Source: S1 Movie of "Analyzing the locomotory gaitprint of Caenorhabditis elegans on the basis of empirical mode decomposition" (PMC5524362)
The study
The authors film single young adult C. elegans swimming in liquid and develop an image-analysis method, based on body curvature over time, to compare strains by their locomotion.

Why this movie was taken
It illustrates how the worms used in the study move. The study uses wild-type N2, TJ356 and CL2070 (both carry the dominant rol-6(su1006) allele), CB0061 (dpy-5) and CL2120 (human Aβ 1-42 expressed in muscle). The first frame is labelled N2; which other strains are shown, and in what order, is not stated, and the last frame has no label. Each worm is alone in NGM buffer in a PDMS microchip chamber 2 mm in diameter and 91 µm high, at 24°C. Imaging is by phase contrast with a 4× objective; no fluorescence is described for these recordings. Original recordings were 2.5 s at 100 frames per second; playback speed is not stated and no clock or scale bar is visible in the two frames seen.

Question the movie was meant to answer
How does each worm bend and move its body while swimming, and does this differ between strains?

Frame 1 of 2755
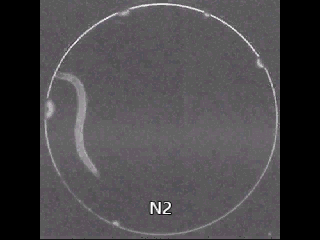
This wild-type (N2) young adult bends by contracting body-wall muscle on one side while the opposite side relaxes. Its muscle runs in four longitudinal strips, two dorsal and two ventral, anchored through the epidermis to a collagen cuticle. From other work, cholinergic motor neurons excite one side while GABAergic neurons inhibit the other, and stretch-sensitive feedback helps pass each bend along the body. Pressurised body fluid and the elastic cuticle resist shortening, so contraction becomes bending. In water, waves normally travel from head to tail at roughly 2 Hz, with longer wavelengths than in crawling (PMC4277086).

The strains in the study perturb different parts of this machine: rol-6 and dpy-5 alter cuticle collagens, twisting or shortening the body, whereas CL2120 burdens muscle with human Aβ.

Here the worm holds two opposite bends, a sharp one near the end touching the wall and a shallower one beyond mid-body, so dorsal muscle is probably shortened at one level and ventral at the other. Judged against the 2 mm chamber, it is about 1 mm long and slender, as expected for a normal adult. The two ends taper too similarly to tell head from tail here. One frame cannot show wave direction or frequency, and wall contact may be sharpening that bend.

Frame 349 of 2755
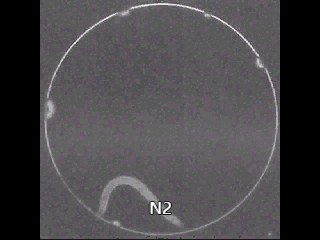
The wild-type worm turns its undulation into steady forward travel, circling about four-fifths of the chamber near the wall, roughly three body lengths (3.3 mm), always with the same end leading. That leading end is the one touching the wall in the first frame, and it is probably the head: the front of the body swings through curvatures more than twice as large as the rear.

The recording steps to a new pose only about every five frames, but those steps are close enough to follow the beat. Dorsal and ventral muscle alternate in command, repeating about every 16 frames, some 21 beats here, and the bend reaches the tail about three-quarters of a cycle after the head. That is a head-to-tail wave of a little under one wavelength per body, and each beat carries the worm about 0.15 mm. Forward thrust follows because viscosity dominates at this scale and a slender body slips lengthwise more easily than sideways.

Its head repeatedly reaches the wall and the body turns along it, so contact probably steers the circling, though dorsoventral bias could contribute. Now one deep bend dominates, showing how far the muscle and flexible normal cuticle can curve.

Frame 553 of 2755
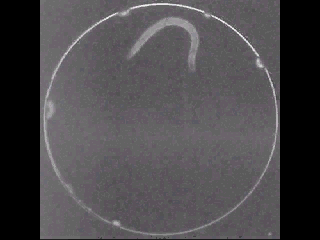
The wild-type worm keeps driving itself forward around the wall, its same end leading through a little over another two-fifths of a circle, about 1.9 mm. Its beat is unchanged: bends still alternate sides about every eight frames and still appear first behind the head, then at mid-body, then in the tail half, while the head has already swung to the opposite side. Each shift probably reflects excitation passing to more posterior motor neurons and muscle, with the opposing side inhibited.

The head touches the wall again and again, but at one point the anterior body turns sharply inward without touching it, so contact alone may not explain the circling. A slight bias of the rear half toward one side could also help turn the body.

By the last frame the strain label has gone and the background is beginning to change, as if another recording is being blended in. The worm itself moves on without a break in place, size or rhythm, so the slender animal now deeply bent once is still the N2 worm.

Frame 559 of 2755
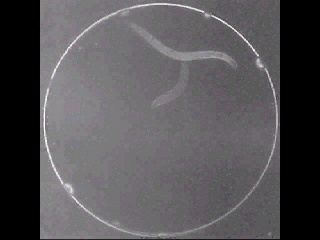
The wild-type worm keeps beating while its recording dissolves into the next one. Between frames 553 and 559 its body goes from one deep bend to an S and then to the mirror-image S, so muscle on opposite sides has exchanged command at each level of the body, at the same pace as before. The poses still show roughly one wave per body length, with dorsal and ventral muscle shortened at different levels.

A second, much fainter body now overlaps it. Each worm was filmed alone, and marks on the chamber wall fade in and out together, so these are two separate animals or moments, not worms touching. The fainter body is too dim and too overlapped to judge its length or strain.

The deep bend gives way to each S in a single step because the recording shows a new pose only about once in five frames. An abrupt change here is therefore not an unusually fast muscle stroke.

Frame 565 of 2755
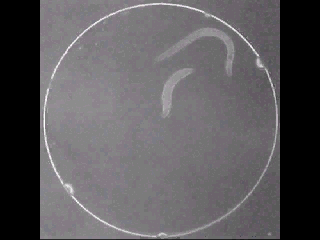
The short, stout worm now coming into view bends alternately to its two sides: its body curves one way at frame 559 and the opposite way here, so dorsal and ventral muscle have swapped dominance. The movie is still dissolving between recordings, and this animal strengthens while the slender N2 worm fades.

Judged against the chamber, the newcomer is only about 0.5 mm long, half the length of the slender worm, yet just as broad, so its width is nearly a quarter of its length rather than a tenth. A larva would be thinner, so this is most likely the dpy-5 adult (CB0061), though no label confirms it. From other work, DPY-5 is a cuticle collagen needed for normal body length. With fewer wavelengths fitting a short, thick body, this worm holds mainly one broad bend.

Poses change only about once in five frames, so a reversal from one pose to the next shows alternation but not yet a frequency.

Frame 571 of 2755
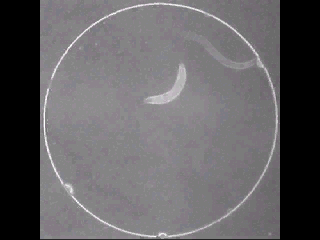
The short, stout worm flips its body from one C-shaped bend into the opposite one, so the strips of muscle that were shortened at frame 565 have lengthened and those across from them now dominate. Both ends swing to one side while mid-body shifts the other way, with little net travel. This recoil is expected of a free swimmer, whose side-to-side forces nearly cancel in viscous liquid.

Almost the whole body changes side together, as expected if it holds less than a full wavelength. The outgoing slender worm, by contrast, goes from one deep bend to an S as it fades. In a viscous fluid, simply retracing the same poses gives no net thrust, so this short worm still needs a lag between head and tail; these poses do not resolve one, or which end is the head.

The stout body keeps its proportions as it becomes clearer, supporting the probable dpy-5 reading. Its bend remains deep, so a Dpy cuticle, if present, still flexes.

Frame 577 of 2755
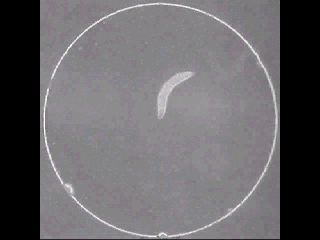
The short, stout worm switches bending side again: the muscle on the outside of its C at frame 571 is now on the inside. It has therefore held opposite C-shapes at frames 565, 571 and 577, which supports alternating dorsal and ventral contraction rather than a lasting one-sided coil. Cross-inhibition by GABAergic motor neurons, known from other work, probably helps the stretched side relax.

The body has already reversed by frame 574 and then looks unchanged. The muscle could be pausing at peak contraction, but repeated movie frames are at least as likely, so even spacing of these poses gives no beat frequency.

Both ends swing across while the body's centre stays nearly in place, so this worm beats vigorously with little net progress. The present bend is strongest near mid-body and slightly shallower than before. Neither end can yet be called the head. The slender worm has almost gone, and the newcomer's unchanged short, broad shape still fits dpy-5.

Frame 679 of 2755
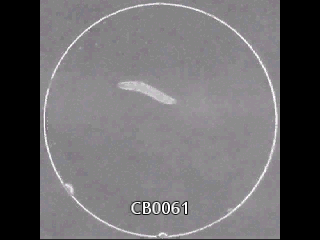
The worm is now labelled CB0061, confirming the dpy-5 adult, and its muscle does turn bending into some forward travel. The body advances about 0.2 mm, under half its length, while its axis turns by roughly 60° in open liquid without touching the wall. The same end leads throughout, so it is probably the head.

Up to about frame 626 the body changes side at nearly every new pose. From frame 631 the pattern becomes lopsided: one side holds deep bends over two or three poses, then yields to a single shallow bend the other way. The body turns toward that favoured side, so a stronger or longer contraction there probably steers it.

The head-to-tail lag that thrust requires now shows. The favoured bend is sharpest at the head at frame 631 and at mid-body by 641, and in several poses the head is hooked while the rear is nearly straight. This qualifies my earlier impression of the whole body switching sides together.

These bends are not feeble: at their deepest the short body turns through about 165°, as much as N2's deepest. Small progress therefore probably comes from the short, thick shape rather than from weak contraction.

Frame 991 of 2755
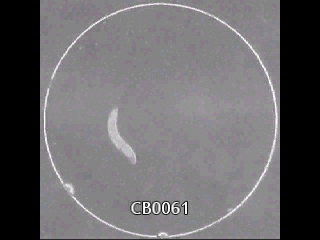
The dpy-5 worm (CB0061) keeps swimming forward, but slowly: its body moves about 0.65 mm along a curved path, a little over one body length, ending about 0.5 mm away, while its axis swings through roughly 130°. The same end leads throughout. In a similar number of frames N2 covered about 3.3 mm.

The lopsided bending seen before fades early in this stretch, and the two sides then share the bends almost equally, changing command at nearly every new pose. One complete beat takes about 11 frames against about 16 in N2, so if both recordings were sampled alike this worm beats faster, yet each beat carries it only about 5% of a body length against N2's 15%. The short, stout body, rather than a lack of strokes, is therefore the likelier limit on thrust.

Bends reach the rear about a quarter to a third of a cycle after the head, which fits a head-to-tail wave much longer than the body. The beat is so close to the pose interval that this lag is only roughly known.

The worm turns without touching the wall and without a lasting bend to one side. Small differences in the timing or depth of strokes may be enough to swing so short a body.

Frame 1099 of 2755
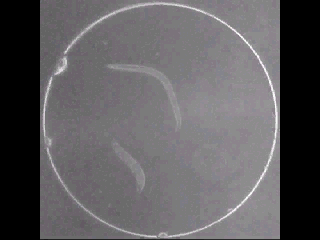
The dpy-5 worm (CB0061) keeps its head-led, alternating beat and creeps forward about 0.2 mm, under half a body length, in open liquid. The sides still change command at nearly every new pose, and the head still leads the rear by roughly a quarter of a cycle, which again fits contraction spreading backward, although the beat is sampled too coarsely to give a wave speed.

The worm's axis swings with each bend but ends within about 10° of its starting direction. Its earlier steady turning was therefore temporary rather than built into this body.

By the current frame this worm is fading as the movie dissolves to another recording, so the two animals are not sharing a chamber. The newcomer is about 0.95 mm long and slender, so it lacks the Dpy shape. It shortens one side strongly around mid-body, with both ends nearly straight. With no label, N2, the rol-6 strains and CL2120 all remain possible; a roller's twist could not be judged from one pose.

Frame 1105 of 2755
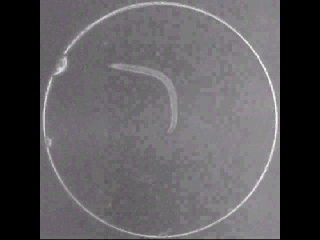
The slender newcomer keeps the same side of its body contracted, and its bend is deeper in this pose than in the last, roughly 110° against 75°. The added curvature lies mostly toward one end: at frame 1099 that half ran nearly straight to its tip, but now it has swept about 0.07 mm inward and its tip hooks to the concave side. The opposite half stays nearly straight and barely moves. More muscle along the inner side may have been recruited toward the hooked end, but these are only two successive poses, and much of a beat could have passed between them. Without net travel, I cannot tell head from tail or which way the bend moves.

The dpy-5 worm switched sides between successive poses, whereas this one has not. That could mean a slower stroke, a one-sided posture, or a beat caught near the same phase twice. The dpy-5 worm has almost vanished. The newcomer remains unlabelled, and its smooth curve does not exclude a rol-6 twist.

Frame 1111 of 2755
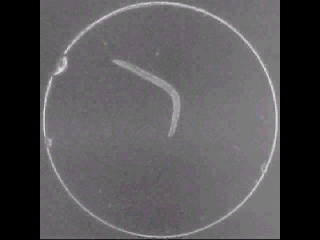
The slender worm again shows the same side contracted, now with its sharpest curvature about a third of the body length from the end that was hooked, roughly 0.1 mm nearer that end than before. The other half has straightened and swung about 20° outward, so the inner muscle there has lengthened while the next stretch is shortened. The total bend is about 80°, less than at frame 1105, and the hooked tip has partly straightened.

Three poses in order suggest a bend creeping toward the hooked end, but they do not establish a wave. The recording shows one pose about every five frames, and if the worm completes almost a whole bend cycle between poses, the pattern will seem to move backward slowly, like a spoked wheel under a strobe. If that end is the head, a true creep toward it would push the worm tail first. Almost no net travel has occurred to decide.

The pose barely changes after frame 1109 because frames repeat. The strain remains unlabelled.

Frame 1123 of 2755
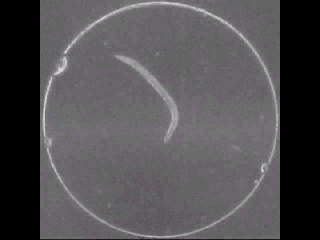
The slender worm still shows the same side contracted in every pose, and the bend again lies closer to the end that hooked earlier. The sharpest curvature has gone from just over a third of the body length from that end to about a quarter, roughly 0.1 mm. On the way, at frame 1115, that end swept inward and the total bend increased again, so the bend does not simply ease off after frame 1111.

Mid-body has straightened and turned by about 20°, so inner muscle there has relaxed. The far end now curls gently to the same side, which looks like the beginning of a second bend. In ordinary planar swimming I would expect that new bend to curve the opposite way, as in N2.

Two readings remain open. The bend may really creep toward the hooked end, or each pose may catch a fresh bend slightly short of the place the last one had reached. With almost no net travel, head and tail stay open. The pose is unchanged after 1119 because frames repeat.

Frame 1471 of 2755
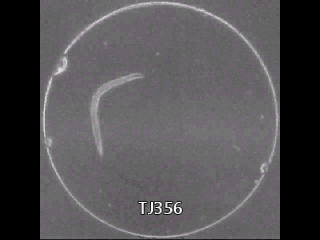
The worm is now labelled TJ356, and it behaves as a roller should, circling forward with its bend always on the inside of the turn. Its heading swings through about 220° in open liquid, and mid-body travels about one body length, against N2's three in a similar number of frames. In every pose the mid-body curves the same way.

From other work, rol-6(su1006) twists the worm along its long axis and makes it roll (PMC13370748). Dorsal and ventral strips could then take turns facing inward, so I should not have said that one side's muscle stayed contracted. I cannot see the rotation itself.

The end that hooked earlier leads and bends more strongly, so it is probably the head. From pose to pose the inward bends creep from tail toward head, repeating about every 38 frames. True waves in that direction would push the worm tail first, so this is almost certainly a strobe effect: the bends recur slightly faster than one per pose, about every six frames, and really run head to tail.

The curvature also carries a weaker rhythm near 12 frames, about half that rate. Two inward bends per body beat is what I would expect if dorsal and ventral strokes both end up on the inner side.

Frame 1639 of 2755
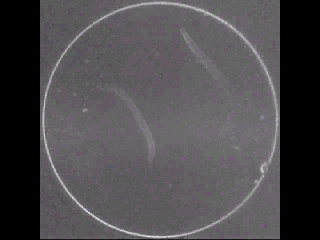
The TJ356 roller keeps turning the same way, always bent inward. By frame 1611 its head-to-tail axis has swung through about 105° while mid-body advances only about 0.2 mm, so much of its effort goes into pivoting.

Successive poses again show inward bends stepping from the tail half toward the head (frames 1496 to 1516, for example), with a fresh one entering at the tail as the last reaches the head. Since the worm moves head first, I still read this as bends running head to tail at a little more than one per pose. It also explains the headward creep at frames 1099–1123.

No clear outward bend appears between the inward ones, and two inward bends can coexist, one near each end. A rol-6 body rolling about its axis could bring dorsal and ventral muscle to the inner side in turn, which would give two inward bends per beat. A lasting contraction of one side would give a fixed curve, not this train of bends.

The movie is now dissolving to another recording, so the roller's faint tail is not a change in the animal. The newcomer is slender, probably sharply bent, and unlabelled.

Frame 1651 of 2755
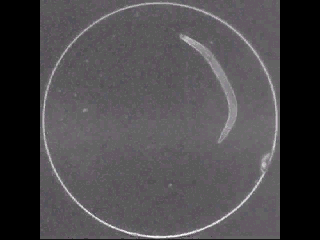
The slender newcomer carries its main bend just past mid-body at frame 1645 and in about the last quarter by frame 1649, roughly 0.2 mm nearer one end, with the same side staying concave. Mid-body has almost straightened, so the muscle there has relaxed while another stretch has shortened. These are two successive poses of a recording that shows one about every five frames. They could be one bend travelling toward that end or two different bends, and with almost no net travel I cannot yet say which end is the head.

At frame 1645 the other half bends gently to the opposite side, giving an S. By 1649 it curves the same way as the rest, making a C, so the side in command has switched there between poses.

The faded TJ356 worm showed no such clear outward bend. One S pose does not rule out another roller, since CL2070 also carries rol-6. The newcomer's length, about 1.1 mm, argues against dpy-5, but N2 and CL2120 remain possible. The pose is unchanged from 1649 to 1651 because frames repeat.

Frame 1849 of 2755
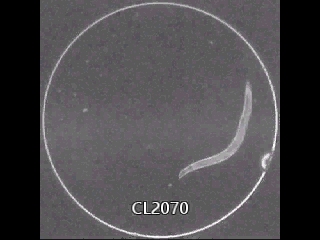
The newcomer is now labelled CL2070, and like the other rol-6 strain it swims in a curve, its dominant bend always on the inside of the turn. Its mid-body advances about 0.5 mm, nearly half a body length, while its axis swings steadily through roughly 50° without touching the wall. TJ356 turned faster per movie frame, at a similar pace of travel. The same end leads throughout and the body bends more behind it, so it is probably the head.

The front three-quarters of the body and the tail follow different rhythms. In front, inward bends recur about every ten frames with hardly any outward bend between them. The last fifth of the body instead swings outward as often as inward, and completes that cycle in about 20 frames (outward near 1661, 1681, 1701, 1781 and 1801). So the opposing muscle does contract: the worm beats about once in 20 frames, and each beat yields two inward bends farther forward.

The rol-6 twist may roll each active strip toward the inside in front while the tail escapes this. The rolling itself cannot be seen, and the beat is sampled too coarsely to follow single bends along the body.

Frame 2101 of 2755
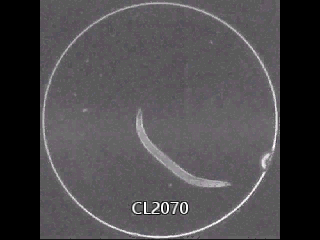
The CL2070 worm keeps circling forward the same way, bending repeatedly inward over most of its length. Mid-body advances about 0.5 mm while the axis swings through roughly 90°, the same end leading and never meeting the wall. It turns somewhat faster than before, but still more slowly per movie frame than TJ356.

Outward bends remain almost absent in the front three-quarters, yet the tail still swings outward in about a third of the poses, alternating with inward swings. Muscle on both sides is therefore still at work.

By 2017 and again now, the worm holds two bends on the same side, one near each end, joined by a nearly straight stretch. A planar wave should bend the opposite way at one of those places. Two same-side bends about half a body apart are what would result if successive dorsal and ventral strokes were both carried to the inside, as the rol-6 twist could do. Outward contraction that was merely weak should leave one inward bend per beat, not two. Bending out of view is less likely to hide much, because the 91 µm chamber leaves an adult little vertical room.

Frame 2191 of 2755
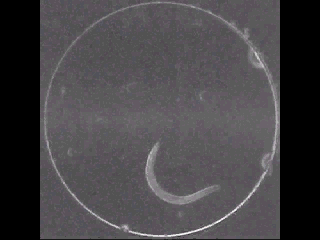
The CL2070 roller pushes its head slowly round the same turn. Mid-body advances about 0.14 mm while the axis swings through roughly 30° by frame 2171. Inward bends still recur about every ten frames, so the bend seen near the head in one pose and at mid-body a few poses later need not be the same one, and wave direction is inferred here from the head-first travel rather than followed.

A slight outward bend shows in the tail half at 2116 but is weaker than the inward ones, and outward tail swings are now scarcer than earlier. Opposing muscle is therefore probably still active, with the rol-6 twist masking its strokes.

By the current frame another recording has replaced this one. The newcomer, about 1 mm long and slender, bends through roughly 140°, so muscle along its inner side can still shorten strongly. It is unlabelled, but CL2120 is the only study strain not yet shown. If so, human Aβ has not abolished contraction, although one pose reveals nothing about rhythm or whether the sides alternate.

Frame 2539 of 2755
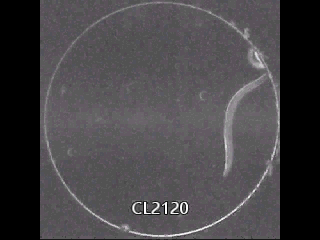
The worm is now labelled CL2120, and its muscle still bends the body strongly to both sides. Bends change side about every 13 frames, a full beat taking about 27 frames, so dorsal and ventral muscle alternate some 13 times here without the one-sided circling of the rol-6 strains. One side is favoured in roughly two-thirds of poses before frame 2423, and the body turns by about 100° toward it, helped by repeated wall contact.

Bends run from head to tail, reaching the tail more than half a cycle after the head, much as in N2. The same end leads, so it is probably the head.

The body advances about 0.9 mm, nearly all before frame 2423, then almost stalls. The beat and the head-to-tail lag do not change during the stall, while the head pushes again and again at the wall and the lump on it. Obstruction therefore explains the stall better than failing muscle or disturbed timing.

N2 beat about every 16 frames and covered three body lengths in a similar stretch. If both recordings were sampled alike, this worm beats more slowly and bends less deeply in front. Aβ, known from other work to impair body-wall muscle (PMC12470765), might contribute, but one worm cannot separate this from individual variation.

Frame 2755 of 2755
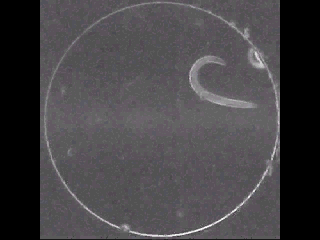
The CL2120 worm swims forward again, then reverses and begins a deep turn. After its head leaves the wall it advances about 0.3 mm up to frame 2660, still passing bends from head to tail: one near the head at frame 2601 lies at mid-body by 2616 and near the tail by 2621. The earlier stall was therefore temporary and probably due to contact.

Around frame 2666 the head stops advancing and the wave turns round. A bend in the tail at frame 2711 reaches mid-body by 2721 and the head by 2731, and the body slips backward about 0.1 mm, as tail-to-head waves should make it. From other work, backward movement is driven by A-class motor neurons, a circuit separate from the forward one (PMC5780044). No wall contact precedes it, so it may be spontaneous.

From frame 2731 the head bend is kept instead of alternating, and deepens through the front half to roughly 190°. A sharp omega turn often follows backward escape from touch (PMC6062986), and this looks like the start of one, though the movie ends first. Aβ-burdened muscle can thus still shorten strongly and change direction. The mid-body bump is a fixed chamber mark, not a vulva, so dorsal and ventral remain unknown.

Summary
Each worm swims by contracting body-wall muscle on one side while the other lengthens. From other work, motor neurons and stretch feedback pass the bend along the body, and the pressurised, collagen-cuticle-covered body springs against it. A head-to-tail wave then pushes on viscous liquid. N2 (frames 1 to about 571) alternated sides about every eight frames and circled near the wall, covering about three body lengths by frame 349 and five in all. The short, stout dpy-5 worm CB0061 (about 559–1101) flipped between opposite C-shapes and crept forward about two body lengths. TJ356 (about 1099–1641) turned continuously, bending only inward over most of its body; CL2070 (about 1641–2186), also rol-6, did the same more gradually while its tail still swung both ways. CL2120 (about 2171–2755) alternated deep bends, stalled while its head pushed at the wall, swam forward again, then reversed with tail-to-head waves from about 2670 and began a deep head turn of about 190°. Head-to-tail waves can be followed in N2 and CL2120, roughly in CB0061, and only inferred in the rollers. Between recordings the movie dissolves, so overlapping worms never met.

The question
The movie answers this partly. It shows clear differences in bending style: N2 alternates sides and travels far, about 15% of a body length per beat; dpy-5 makes broad, mostly single bends, as deep as N2's at times, but gains only about 5% per beat; both rol-6 worms circle with same-side bends (1126–1611, 1661–2171); CL2120 alternates strongly but travels less than N2. If all recordings were sampled alike, one beat takes about 16 frames in N2, 11 in dpy-5 and 27 in CL2120, with about 12 in TJ356 and 20 in CL2070 less certain. True frequencies in Hz cannot be read, since playback speed is unknown and a new pose appears only about every five frames; in TJ356 this makes bends seem to run from tail to head. It does not show whether these are strain differences, because each strain is one worm. Wall contact also confounds N2 and CL2120. Body rolling and muscle activity were not visible.

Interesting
1. Both rol-6 worms lack outward bends over most of the body, yet inward bends come at about twice a slower rhythm. In CL2070 that slower rhythm is the tail swinging to both sides. Dorsal and ventral strokes may therefore both end up inward as the twisted body rolls, giving two inward bends per beat. I am confident of the pattern in CL2070, less so in TJ356, and moderately of the cause. Test: film faster and image muscle calcium with dorsal or ventral strips marked.

2. CL2120 beats more slowly than N2 in movie frames, but its head-to-tail lag holds even during the stall, and it can still reverse and make a deep turn. Aβ may slow the rhythm or weaken bending without upsetting coordination; individual variation could also explain it. Confidence is low. Test: compare beat rate, bend depth and phase lag in many worms with matched controls, away from walls.

3. The dpy-5 worm beats fast and bends deeply but gains little distance. A short, thick body holding only about a third of a wavelength may limit thrust. Confidence is moderate. Test: compare dpy-5, rescued and length-matched worms for distance per beat, and model thrust using measured shapes.

